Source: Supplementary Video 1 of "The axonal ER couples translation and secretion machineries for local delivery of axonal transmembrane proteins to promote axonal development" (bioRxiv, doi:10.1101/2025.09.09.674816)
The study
The authors use cultured rat hippocampal neurons to ask how transmembrane proteins leave the endoplasmic reticulum (ER) and reach the axon surface. In the RUSH system a cargo is held in the ER by a streptavidin hook until biotin is added, which releases it synchronously.

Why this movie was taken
To follow released cargo live, in control and with brefeldin A (BFA), a drug used to block ER-to-Golgi trafficking. Four panels: a, SYT1 control; b, NF186 control; c, SYT1 + BFA; d, NF186 + BFA. Each has a merge at left (cargo tagged with mNeonGreen, yellow; NF-CF640R, a neurofascin antibody marking the axon initial segment, magenta) and the cargo alone at right in inverted grey (dark = signal). Magenta arrows mark the NF-labelled neurite. Spinning disk confocal. The clock has no unit, probably hours:minutes; panel b reads 00:00 in both frames seen, so panels may not run together. Frame interval not stated. Scale bars 10 µm.

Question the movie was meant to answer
Where does each cargo signal go over time in the cell body and neurites, and does BFA change this?

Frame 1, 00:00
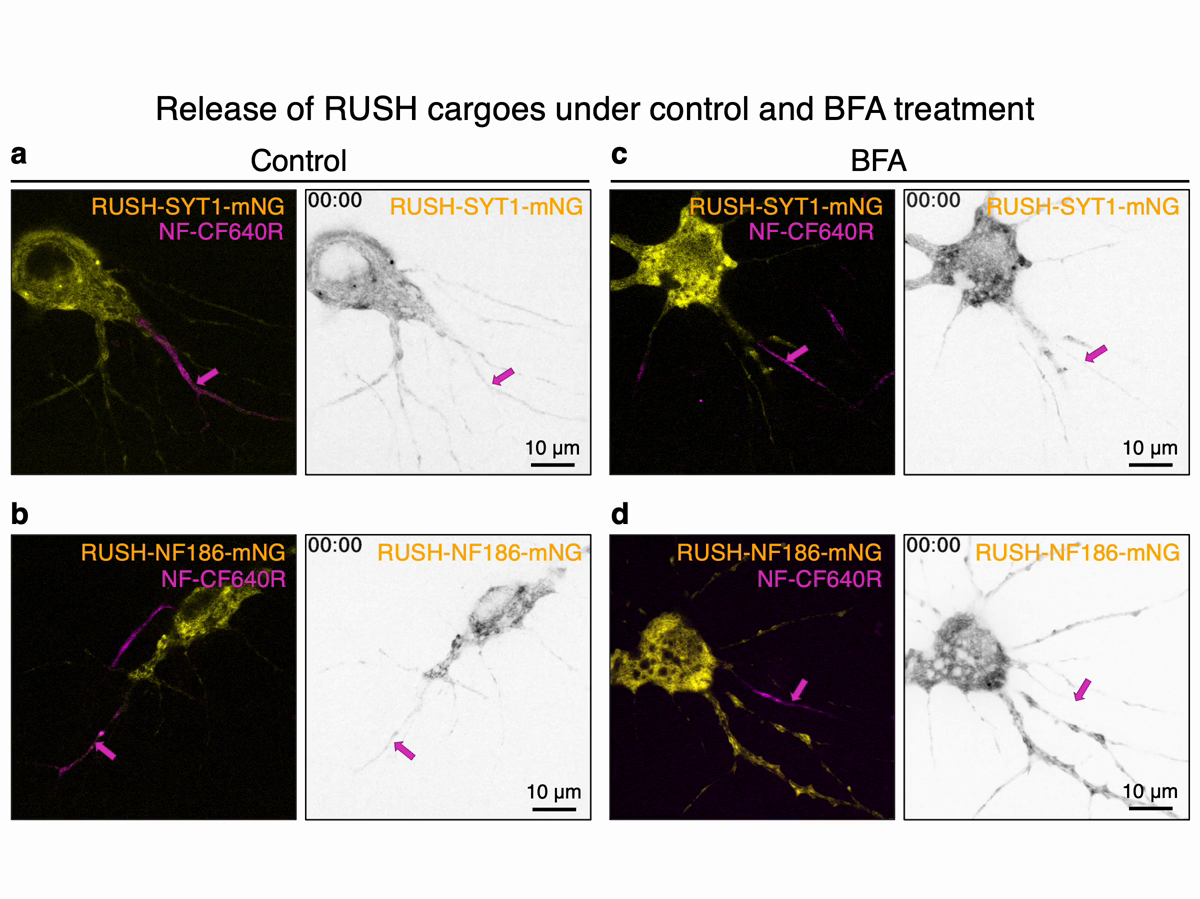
These neurons are holding newly made membrane proteins in the ER, whose network runs from the nuclear envelope through the cell body into dendrites and axon. In each cell the cargo's mNeonGreen fills the cytoplasm and continues into several neurites. In the control SYT1 cell it surrounds a paler nucleus as a fine meshwork, as expected for hooked cargo, but three or four compact, dense spots already sit in the soma, one at its edge. Signal along the neurofascin-labelled neurites, the presumed axons, is faint, so little cargo is there yet. Neurofascin also marks stretches without cargo, probably axons of untransfected neighbours, so the marker alone does not assign an axon to a cell.

Biotin frees the cargo from its streptavidin hook. In the conventional route, it then leaves at ER exit sites, passes through the Golgi and travels in carriers along microtubules. SYT1 is a synaptic vesicle protein; NF186 is an adhesion protein anchored at the axon initial segment. BFA blocks the ARF activation that recruits COPI coats, collapsing much of the Golgi into the ER, so it tests whether axonal delivery needs that route.

The cells do not start alike. NF186 is clumped in the control soma and proximal neurite. SYT1 is patchy in the BFA cell. The NF186 BFA cell has round cargo-free spaces, probably vacuoles, beaded neurites, a dense spot at the soma edge, and cargo that fades out along the marked neurite before the arrow. Expression load, cell health or drug exposure could explain this, so each cell is best judged against its own start.

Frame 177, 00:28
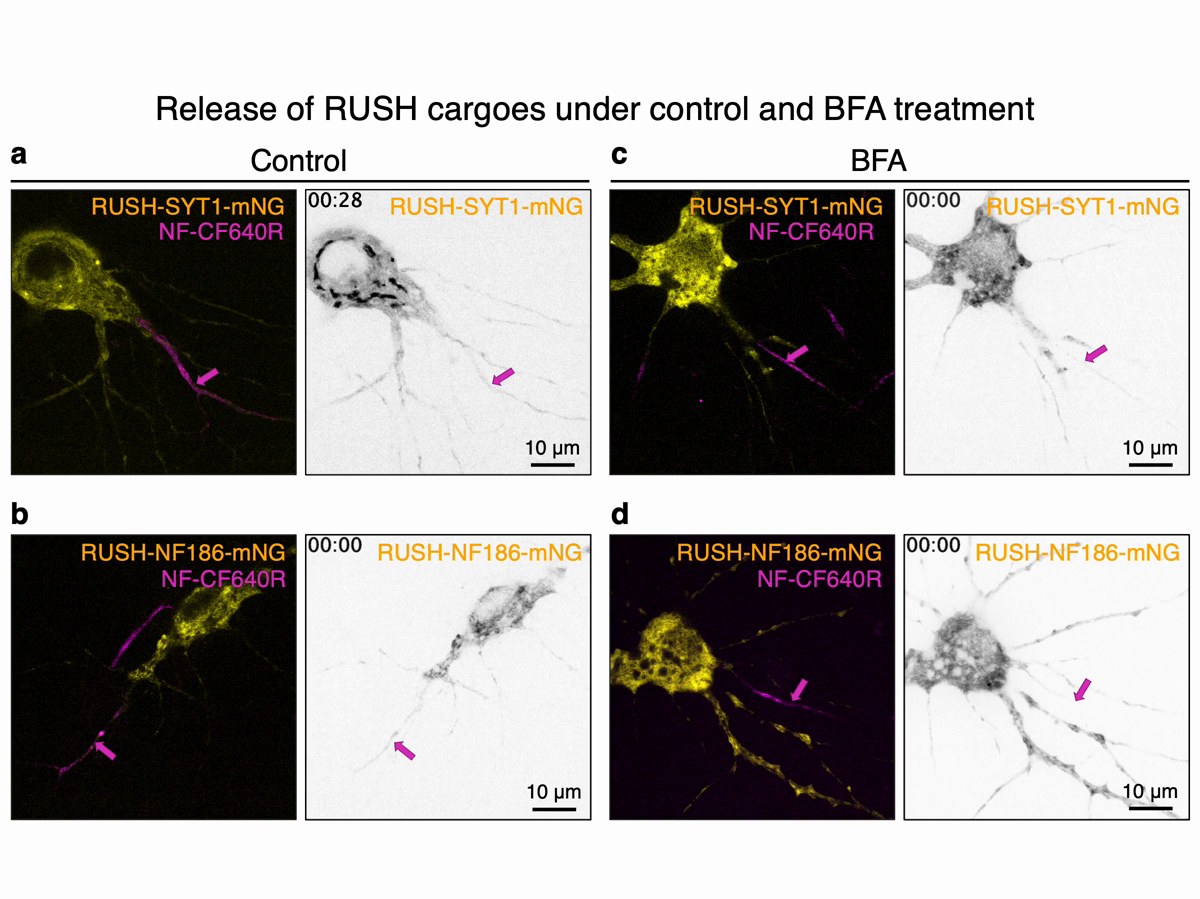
The control neuron is now moving SYT1 out of the ER and gathering it in what is very probably the Golgi. Until about 00:15 nothing leaves visibly, but the ER signal changes: its mesh becomes roughly 15% more even and some of the compact spots fade, though the one at the soma edge stays. Cargo freed from its hook and diffusing through the ER would do this. Thin streaks then appear along the nucleus and in the cytoplasm at 00:16–00:18, and by 00:28 these are intense, elongated ribbons curving around the nucleus and lying toward the neurite bases. The meshwork between them has paled by about 30%, which fits redistribution of existing cargo rather than new synthesis.

The ribbon shape and perinuclear arrangement match the neuronal Golgi seen in other work; scattered ER exit sites would more likely look like small dots, but no Golgi marker is shown. The lag probably combines the time for biotin to unhook cargo with ER exit and transport; the moment of biotin addition is not shown.

Along the neurofascin-marked neurite SYT1 remains faint, so Golgi loading precedes any visible axonal build-up. The other three cells are still held at 00:00, so they say nothing yet about NF186 or BFA.

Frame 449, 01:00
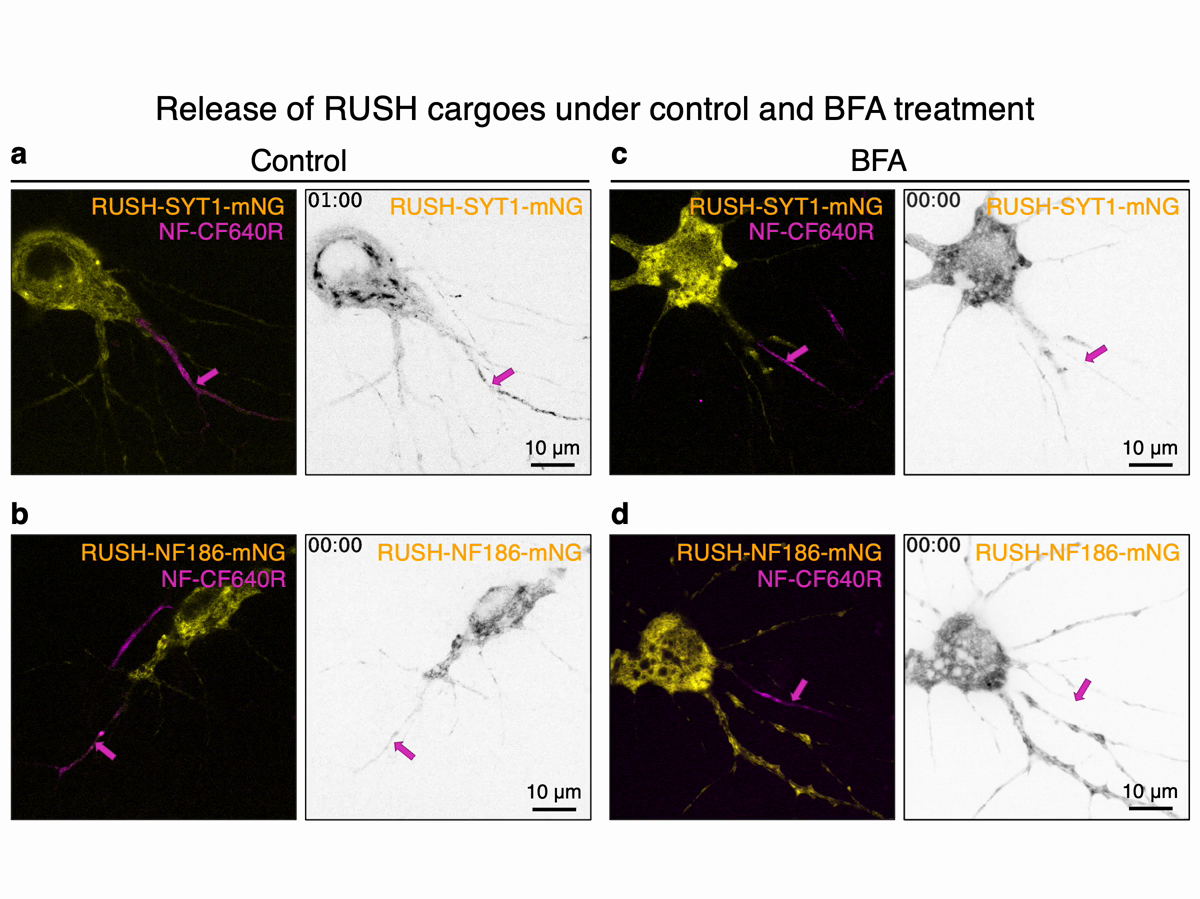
The control neuron is now exporting SYT1 into its axon, following the loading of the presumed Golgi. Along the neurofascin-marked neurite, SYT1 is sparse at 00:35, builds up by 00:43 and forms a dense, beaded line by 00:58, strongest from the arrow outward. Meanwhile the ER meshwork in the soma and dendrites pales further, and the perinuclear ribbons become somewhat thinner and less intense, as expected if the Golgi now sends out cargo faster than the ER refills it.

The beads are probably post-Golgi carriers, which in other neurons kinesins pull along axonal microtubules, though some could be cargo already delivered to the membrane or endosomes; total mNeonGreen cannot separate these. Dendrites show no comparable build-up, so accumulation favours the axon, apart from a few spots in other thin processes.

The sequence fits ER to Golgi to axon but does not prove it, since cargo in axonal ER could also exit locally. The other cells remain at 00:00, so the BFA test is still to come.

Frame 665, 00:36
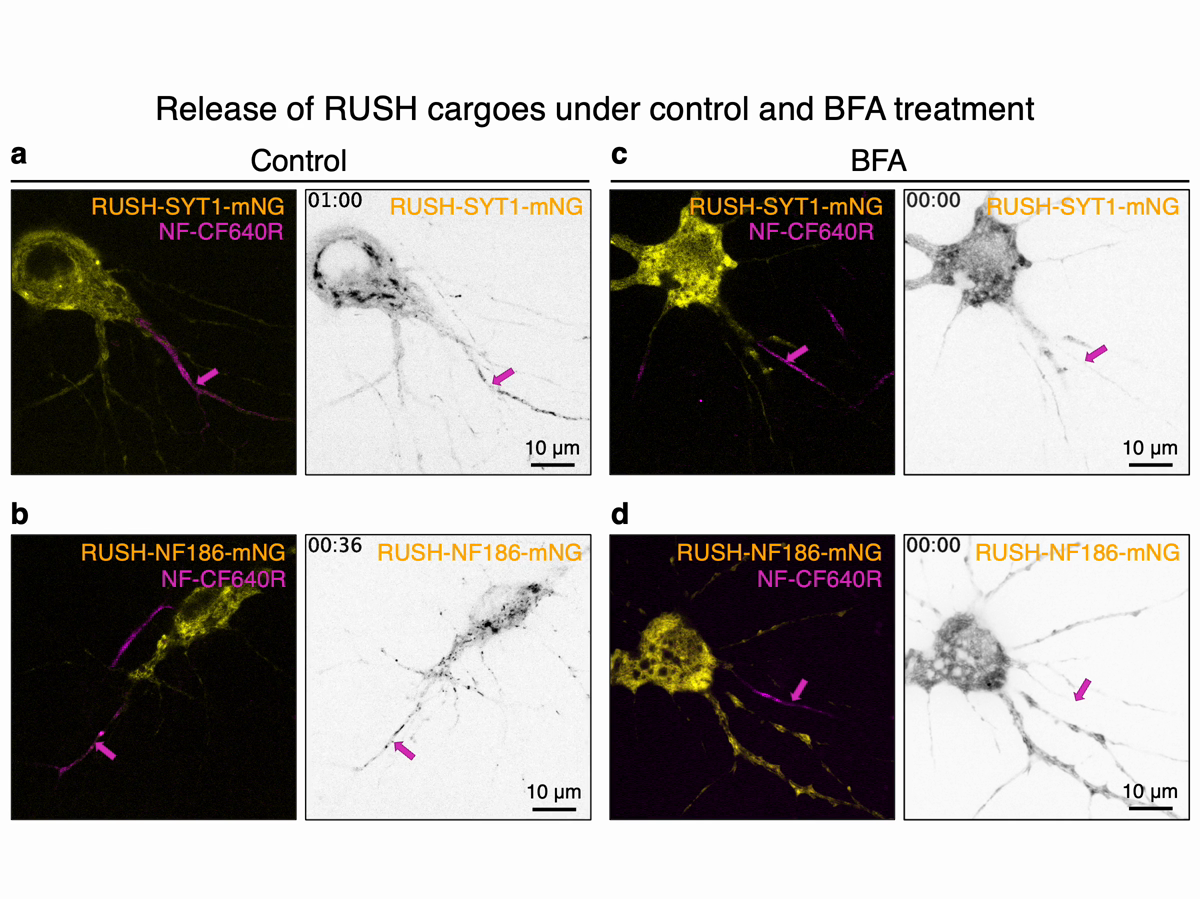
The control neuron carrying NF186 now repeats the ER-to-presumed-Golgi-to-neurite sequence, while the SYT1 cell is held at 01:00. NF186 changes little by 00:06, then condenses into spots beside the nucleus by 00:09–00:12 and large, intense bodies by 00:18–00:24, as the reticular signal in the soma and proximal neurite pales. These bodies are probably Golgi elements filling with released cargo, so the clumps seen at the start were not yet this state.

Export overlaps the end of this loading. Small puncta appear first in the proximal process and several unmarked neurites from about 00:21–00:24, and along the neurofascin-marked neurite from about 00:25–00:28. By 00:36 puncta and short streaks have spread, some at the arrow, and the perinuclear bodies are smaller and more broken up. That fits a loaded Golgi releasing post-Golgi carriers.

NF186 enters unmarked processes earlier and more clearly than SYT1 did. In cortical neurons, vesicles carry NF186 to the soma and axon-terminal membranes rather than inserting it at the initial segment, which it reaches by lateral diffusion before ankyrin-G immobilises it [PMC7511229]. Puncta moving through the marked neurite need not be stopping there, and retention is not yet evident. The BFA cells remain at 00:00.

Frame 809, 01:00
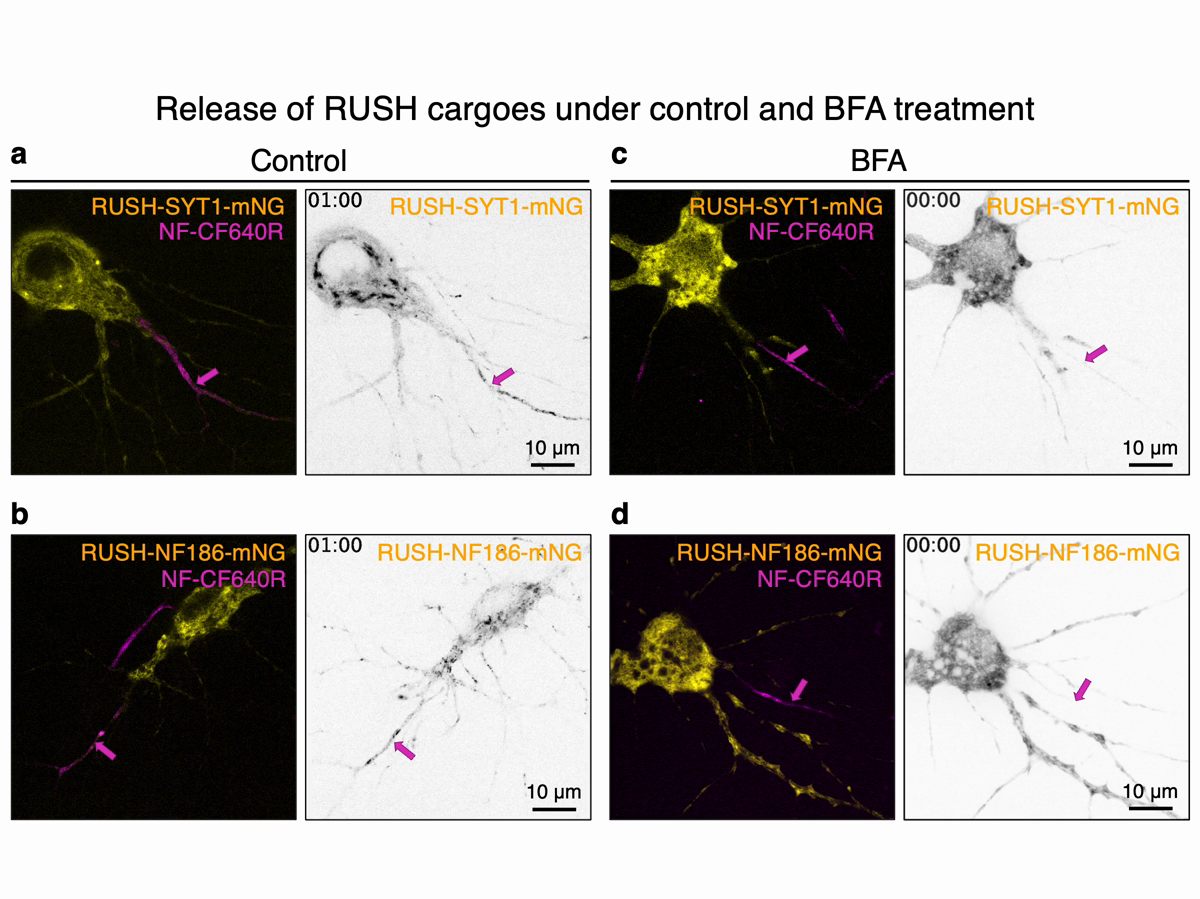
The control neuron keeps emptying its presumed Golgi and spreading NF186 through its arbor. The perinuclear bodies, still dense at 00:36–00:44, break into smaller and fainter pieces by 00:56–01:00, and the soma as a whole loses about a quarter of its signal. Puncta and short streaks stay abundant in many processes and reach some thin distal ones, but their number outside the soma rises little after 00:36. Outflow from the Golgi probably now exceeds refilling from a depleted ER, while carriers in the neurites are arriving about as fast as they leave or fuse.

In the neurofascin-marked neurite, NF186 forms a beaded line past the arrow by 00:40–00:44, then its beads shift and vary in intensity without a clear further rise. That suggests mobile carriers arriving and leaving, though the sampling is too coarse to track any one of them or its direction.

NF186 therefore reaches both marked and unmarked neurites, unlike SYT1's stronger axonal bias. This fits broad delivery before retention, but selective anchoring is still not evident within this hour, and total mNeonGreen cannot show how much has reached the surface. The SYT1 control is held at 01:00 and both BFA cells at 00:00, so BFA remains untested.

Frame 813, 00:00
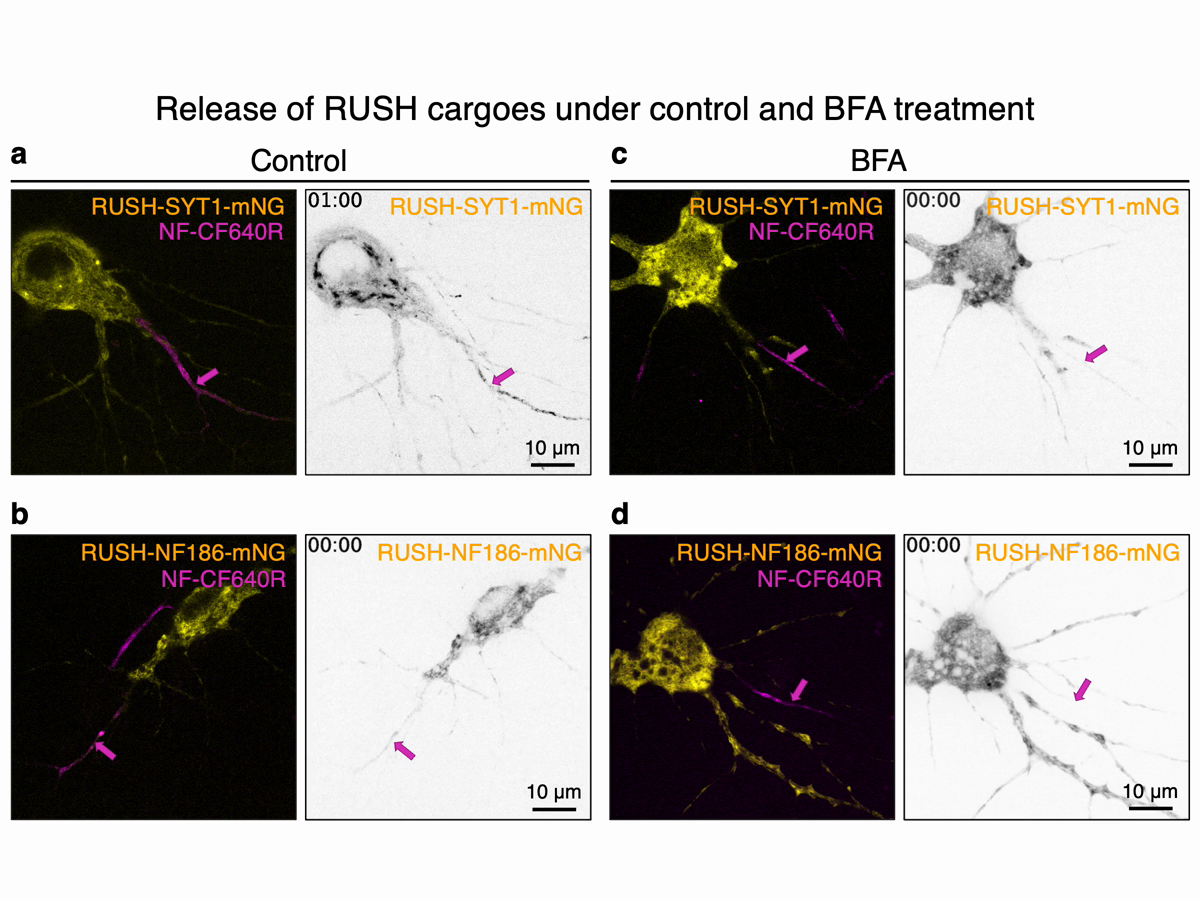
The NF186 control neuron has not pulled its cargo back into the ER; its recording has simply returned to 00:00, so this interval contains no new biology. It does give a direct before-and-after comparison in one cell. While hooked, NF186 sits in the reticular, clumpy ER of the soma and proximal neurite, with only a thin, faint line in the neurofascin-marked neurite. At 01:00 the soma was paler, and discrete puncta filled both marked and unmarked processes.

That contrast supports redistribution of a released pool into carriers. The faint starting line also suggests that a little cargo already occupies ER within the neurite, so some puncta could form locally rather than coming from the somatic Golgi.

The SYT1 control remains at its 01:00 endpoint. Both BFA neurons are still at 00:00, with patchy SYT1 and vacuole-surrounding NF186 unchanged, so the drug's effect is still untested.

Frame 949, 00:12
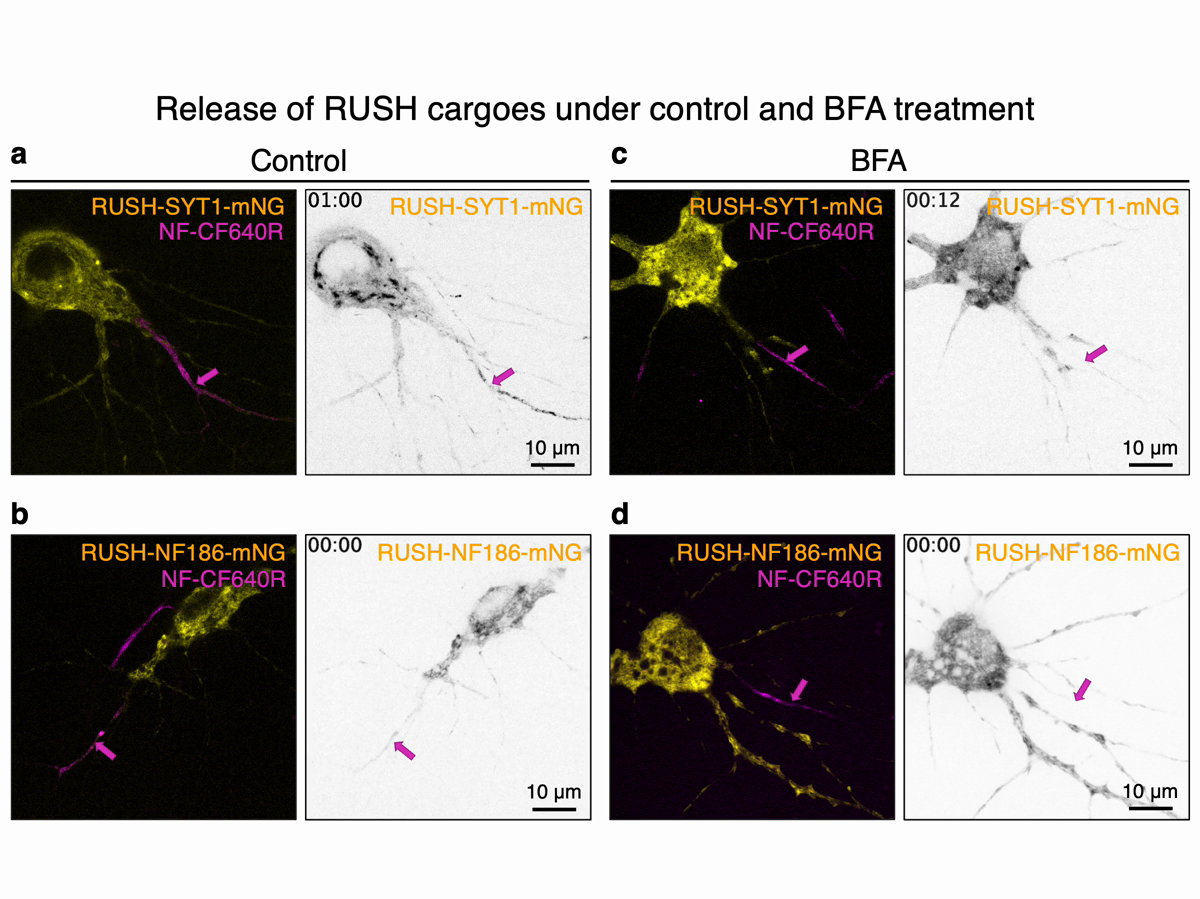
The BFA-treated neuron has begun its run and is so far keeping SYT1 in an ER-like distribution. The soma keeps its strong signal, and its coarse patches are still there at 00:12, only slightly softened, with no perinuclear ribbons. SYT1 stays barely detectable along the neurofascin-marked neurite, and the other processes show no clear build-up.

This fits blocked ER-to-Golgi transfer, but it is too early to credit the drug: the SYT1 control had no ribbons by 00:13 either and formed them only later. The 00:18–00:28 window will be the real comparison.

A compact spot at the soma margin, present at the start, becomes denser and larger by 00:09–00:12, and another darkens on the opposite side of the soma. These could be cargo gathered at ER exit sites, or clumped ER. The control SYT1 cell also had such spots while its cargo was still hooked, so they need not mean a drug-induced stall. Small round cargo-free spaces, also present from the start, shift in position and clarity; they are probably vacuoles or swollen organelles, perhaps from BFA stress. The other three cells are held.

